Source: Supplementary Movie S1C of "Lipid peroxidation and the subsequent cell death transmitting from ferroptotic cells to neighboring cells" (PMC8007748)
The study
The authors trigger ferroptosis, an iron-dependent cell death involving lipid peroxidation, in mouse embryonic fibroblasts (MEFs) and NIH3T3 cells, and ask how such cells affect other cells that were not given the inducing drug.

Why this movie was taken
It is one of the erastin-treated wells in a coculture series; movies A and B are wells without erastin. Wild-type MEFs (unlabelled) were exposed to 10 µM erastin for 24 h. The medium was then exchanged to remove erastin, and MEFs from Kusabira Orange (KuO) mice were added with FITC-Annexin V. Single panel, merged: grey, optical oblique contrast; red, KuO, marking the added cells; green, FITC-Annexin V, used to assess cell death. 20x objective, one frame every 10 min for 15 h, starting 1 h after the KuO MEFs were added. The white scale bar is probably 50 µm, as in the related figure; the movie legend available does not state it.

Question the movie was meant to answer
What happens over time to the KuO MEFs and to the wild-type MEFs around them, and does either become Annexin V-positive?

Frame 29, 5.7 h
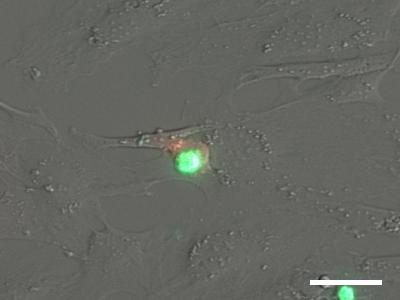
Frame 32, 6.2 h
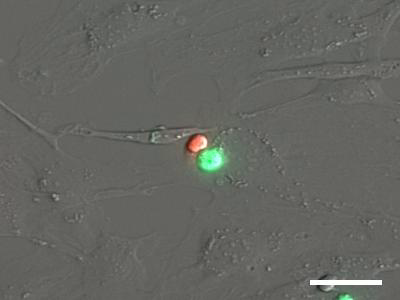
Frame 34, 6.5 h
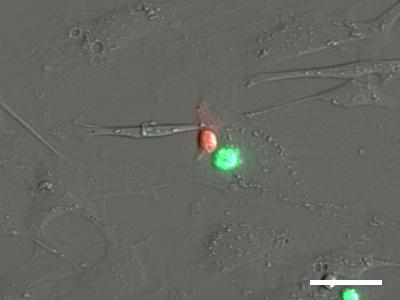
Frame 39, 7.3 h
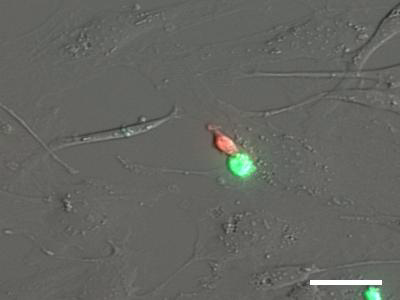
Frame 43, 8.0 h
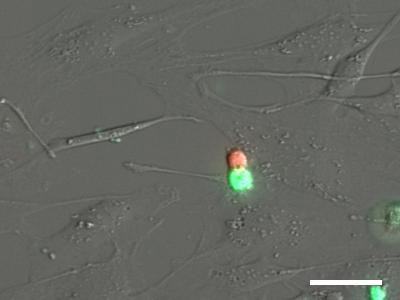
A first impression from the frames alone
An untreated cell rounds and re-spreads three times, then fails to recover from a fourth rounding, with no clear Annexin V. Seen: the KuO MEF is a ball at about 6.0-6.2, 8.0 and 9.5 h and re-spreads each time. It rounds again at 11.5-11.7 h, builds no lasting front, and is drifting loose by 15.8-16.0 h. Gaps between roundings are roughly 1.5-2 h. It keeps its KuO and shows no clear Annexin V rim after it leaves the corpse. Known: rounding needs actomyosin contraction or adhesion loss, and phosphatidylserine exposure or rupture would admit Annexin V. Inference: adhesion or polarity maintenance fails long before the membrane does, so a single snapshot would misclassify the state. Alternatives are mechanical trapping by the corpse, loss of the wild-type foothold, or prolonged imaging medium. The notes report that KuO cells in the wells without erastin (movies A and B) did not collapse lastingly. This is one cell, and four events are too few to claim a rhythm.

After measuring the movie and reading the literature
One corpse-bound cell retracts repeatedly, then stays round
One untreated fibroblast beside a dead neighbour pulled in and partly re-extended several times, then stayed round, blebbed and floated off without clear binding of the death dye in the two frames where this could be measured, although the published figure already marks it dead.

The tests that would decide the cause cannot be run on these files: no ferroptosis inhibitor, adhesion marker, peroxide probe, rupture dye or release from the corpse. What follows is behaviour, with cause inferred.

One untreated fibroblast spends most of this movie beside an Annexin V-positive corpse. It does contract and re-extend. Red area goes 1808 px (4.7 h), 775 (6.2), 1373 (6.8), 655 (8.0), 1076 (9.2), 740 (9.7), about 1280 (near 11), then under 900 until detachment, and shape and brightness agree. The first reader's count is too tidy. The middle recovery is a small lamella beside a round body, none regains the early spread area, and the soma had already compacted twice before 4.1 h. From 11.5 h it stays round, blebs, and is free at 15.8 h.

Repeated recovery was seen in 1 of 6 KuO cells followed. A lasting ball was seen in 4 of 4 followed in erastin wells and 0 of 2 without erastin. Two other cells, in D and F, recovered partly once. The cells are few and were followed largely by eye; the area measure missed D's visible rounding.

Tethering to the corpse is my leading explanation, at about 40%. The cell approaches the corpse in 3 of 4 roundings and shows linking strands once, but the 9.5 h ball has no approach and no link is seen in the first hours. Adhesion loss through transferred lipid peroxides is close behind, at about 30%. The medium was Annexin V binding buffer with serum, and control cells also become spindly.

Annexin V could be scored in two frames only. Green there exceeds background by about 6.5 inside and 2-4 at the rim, against about 60 in Annexin-positive pixels. Weak staining or red bleed-through remains possible. Low green was also measured in balls of D and one F cell, but another F cell carried a green body for a time, and the paper's flow cytometry contains Annexin-positive KuO cells. Annexin negativity is therefore not a general rule.

Fig. 6B shows this same cell and marks it dead at 13 and 16 h; the legend says it was dying on a dead cell. The cycles and the missing stain are not mentioned in what I read. Rounding before membrane failure in ferroptosis is published, as is reversible interphase rounding and contact-dependent spread. What remains new is one cell's partial recoveries before lasting rounding, and a caution about how this published example was called dead.

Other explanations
(1) Adhesion loss from transferred lipid peroxidation with temporary recovery: about 30%. For: lasting balls 4 of 4 in erastin wells, 0 of 2 without; one partial recovery in D and F-right; the paper reports raised Liperfluo in KuO cells. Against: F-upper rounds once without recovery; no probe here. (2) Imaging medium (Annexin V binding buffer plus 10% FBS): about 12% as main cause. For: WT cells become spindly, also in B; red area falls in A (merged adjacent cells and dim red, so weak). Against: no lasting ball in A or B. (3) Ordinary front reversals followed by unrelated death: about 13%. For: the B cell reverses fronts. Against: it does not round. (4) Attempted engulfment of the corpse: about 4%, not separable. (5) Mitotic rounding: about 1%; no division. (6) Artefact of segmentation: rejected for the alternation because shape shows it, but glare and halo affect area and all Annexin scoring before 15.8 h.

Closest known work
Nearest opened: PMC10987646 (passages): states that ferroptotic lipid peroxidation is followed by calcium rise, cell rounding and then loss of membrane integrity, with blebs and balloons before NINJ1-dependent rupture. Same order; differs in directly treated macrophages and no repeated rounding in the passages read. PMC10165398 (passages): partial adhesion loss in interphase HeLa leads to myosin activation and rounding; detached cells can re-spread; Accutase trigger, no corpse. PMC11947162 (passages): contact-dependent spread of ferroptosis to untreated neighbours; no rounding cycles in passages read. PMC8007748 (source, opened): same cell, death while attached. Leads not opened: PMC3312890 (neurons touching corpses undergo apoptosis), PMC12500960 (phosphatidylserine in ferroptosis). Left as new: only that one bystander partly recovered its shape two or three times beside a corpse before lasting rounding.

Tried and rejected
Threshold sweep 8/14/20: alternation persists, second recovery weak. Tracking lost the C cell at 15.8-16.0 h and jumped between soma and front near 4.2 h; corpse-referenced measure only partly captures frame 91. Annexin before separation unscoreable (glare, colour blocks). F-right: tracking fails after about 13.5 h, and a green-yellow body lies on or in this KuO cell at frames 19-27, which may be attached or engulfed debris and goes against calling it Annexin-negative throughout. A: red mask merges adjacent KuO cells; B: mask jumps at about 13 h; both controls therefore rest on viewing. Area fails to register visible rounding in D. Rhythm rejected: too few events. Movie E not scored. Six searches (28-31, 39, 40) gave no paper on repeated rounding of a bystander on a corpse, which is weak evidence of absence.

